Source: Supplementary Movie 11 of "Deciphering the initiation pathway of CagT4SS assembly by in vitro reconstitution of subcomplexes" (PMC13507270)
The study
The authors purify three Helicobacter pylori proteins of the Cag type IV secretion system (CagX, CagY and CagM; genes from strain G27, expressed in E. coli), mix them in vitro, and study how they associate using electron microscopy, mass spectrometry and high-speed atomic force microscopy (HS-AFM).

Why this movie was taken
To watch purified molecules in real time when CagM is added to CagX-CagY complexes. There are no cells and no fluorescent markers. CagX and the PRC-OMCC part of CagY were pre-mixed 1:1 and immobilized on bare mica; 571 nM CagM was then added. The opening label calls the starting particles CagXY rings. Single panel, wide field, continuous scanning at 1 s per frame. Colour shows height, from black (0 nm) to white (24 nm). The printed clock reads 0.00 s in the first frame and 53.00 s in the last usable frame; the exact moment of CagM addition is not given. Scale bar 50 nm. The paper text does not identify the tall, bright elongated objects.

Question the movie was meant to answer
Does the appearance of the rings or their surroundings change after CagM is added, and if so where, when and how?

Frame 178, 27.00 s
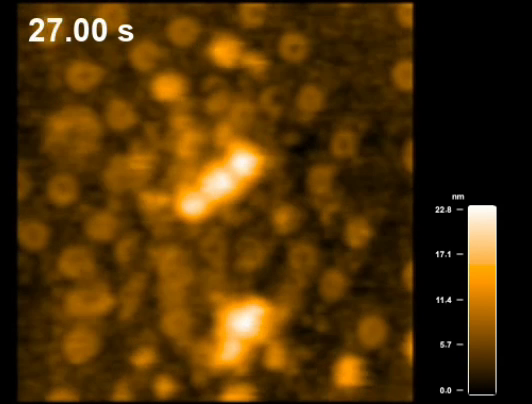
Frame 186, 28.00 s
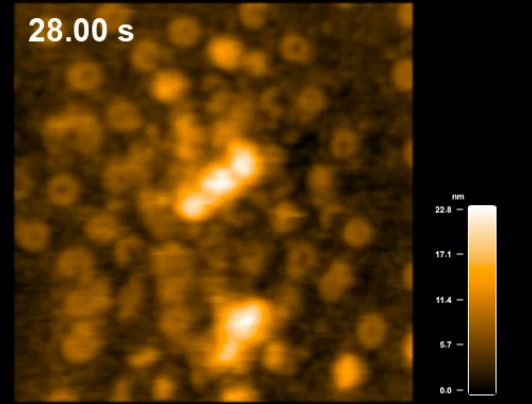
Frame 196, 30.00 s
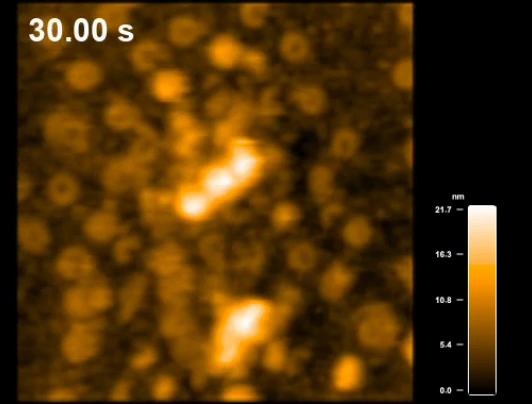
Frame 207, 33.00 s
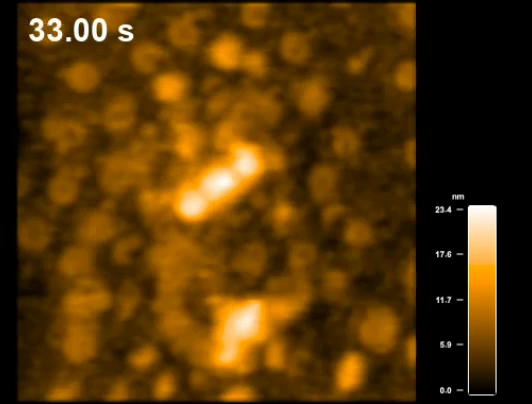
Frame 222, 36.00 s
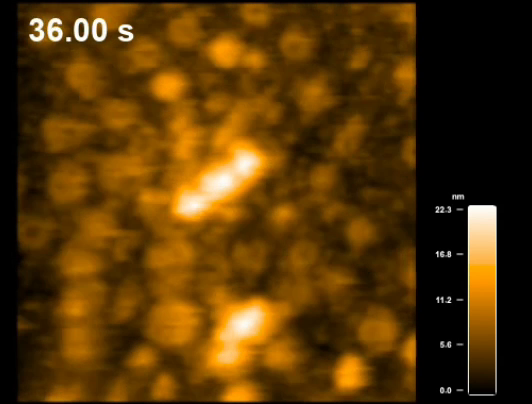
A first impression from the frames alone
Rings wait tens of seconds, then gain a broad collar one by one, mostly within one or two scans. Seen: rings near 20 nm wide through about 25 s become roughly 25-35 nm wide at 26, 29, 37, 44-47, 46 and 50 s, without losing height, while other rings stay narrow. Known: CagM belongs to the outer part of the native core. Inference: rare nucleation followed by cooperative CagM joining, or docking of a preformed CagM oligomer, explains staggered jumps better than independent one-by-one filling. The unknown addition time and the 1 s scan limit this.

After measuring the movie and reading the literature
CagM collars snap onto rings; authors report this
After the protein CagM is added, at least 3 of 18 small bacterial-secretion-system rings (up to 7 with looser criteria) widen from about 20 to 30-34 nm within one or two one-second scans, at different moments, as the authors themselves report; other rings fill slowly or stay narrow.

Do CagX-CagY rings wait after CagM is added and then gain a wide collar suddenly, one by one? Some do; 'mostly' is too strong.

What is missing comes first: no buffer-only movie of this field, no marked addition time, no faster scan at the moment of a jump, and no second wide field of the same kind. What the collar is made of and how it assembles are therefore inferred.

The movie holds 54 real one-second scans. I followed 18 rings and tested nine combinations of collar zone and threshold. Rings 22, 28 and 31 jump within one scan in all nine, ring 38 in eight. Ring 25 usually needs two scans. No ring jumps before 25 s in any setting. These five widen from 19-22 to 30-34 nm; volume grows 1.7-2.4-fold and the core does not sink, so material is added. Against a general rule, rings 16, 33 and 24 fill slowly or partly and eight others stay narrow or change only partly. The jumps of 22 and 25 fall beside disturbed scans; those of 28, 31 and 38 do not.

Added CagM is the likely material: the width fits the paper's 33 nm double ring, and five of five rings given a CagM mutant keep their width, although one had a passing 2.2 nm rise.

How it arrives cannot be told. My simulation of the paper's Fig. 6 rates seemed too slow for the jumps. The same rates also predict almost no full collars, whereas my count in Movie 12 finds 128 of 537 frames full. The simulation is thus a poor judge, and docking and fast cooperative filling stay about equal. Nor is the wait evidence of rare nucleation: ring-free surface roughens after about 32 s as most collars appear, though two jumps come earlier.

The two early collars shrink, to 14% and 22% after 10 s, then read 27-41%; rings 22 and 25 mostly keep theirs. Two against two in one movie is only a hint. A proteasome study shows early-weak, late-strong binding too.

The main finding is already in the source: CagM 'bursting out', joining 'as an intact outer ring', 'often' as 'a pre-formed ring-like assembly'. Supplementary Figs. 4, 24 and 26 were viewed; the main Fig. 5 image was not available.

The event is real in at least three rings and already published, so it scores low. What remains useful is a caution: intact-ring binding is claimed from scans slower than the paper's own 0.4 s dwell times.

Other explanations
1) Tip change or scan disturbance. For: scans at 37-38 and 44-46 s are disturbed, ring 20 also spikes at 37 s, and blob 7 broadens after 40 s. Against: 28, 31 and 38 jump in quiet scans while other rings do not, and blob 6 keeps its width. About 3% for those three; larger for ring 20.
2) Display scaling or repeated frames. Excluded by per-scan scaling and one frame per scan. About 1%.
3) Rings spreading without new mass. Against: volume grows 1.7-2.4-fold and cores do not sink. No buffer-only control. About 4%.
4) Unrelated particle landing. Against: round outlines centred on existing rings. About 3%.
5) Independent one-by-one filling. Poor for 22, 28, 38; fits or is not excluded for 16, 33, 24.
6) Rare nucleation at constant CagM. Not needed, since surface activity rises; not excluded, since 2 jumps precede the rise.

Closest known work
Nearest: PMC13507270 (source, opened): same movie, event and preferred reading. Left as new: only ring-by-ring counts and the shrinking of two early collars.
PMC11024343 (opened): CagM is needed for the outer cap and for CagT and Cag3 joining, not for the periplasmic ring; agrees that CagM joins a ready ring, but static cryo-EM.
PMC5684232 (opened): HS-AFM of proteasome alpha7 rings. A whole-ring change (double ring splitting) occurs within one 1 s frame, and alpha6 binding is short-lived early but much longer-lived by 20 min. Same kind of behaviour in another system, on a far longer time scale.
PMC7511236 (abstract only): places CagM in the native cap; static.

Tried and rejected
Common tip broadening. Display scaling and repeats. Fig. 6 simulation as proof of docking: dropped, since it also mispredicts Movie 12. Movie 12 as a test of onset: not possible, the ring is never bare. Left/right difference: Fisher p = 0.025 for 7 of 10 against 1 of 8, but groups were chosen after looking and with stricter occupancy over the last 6 scans the left count falls to 3-6 of 10; not claimed.

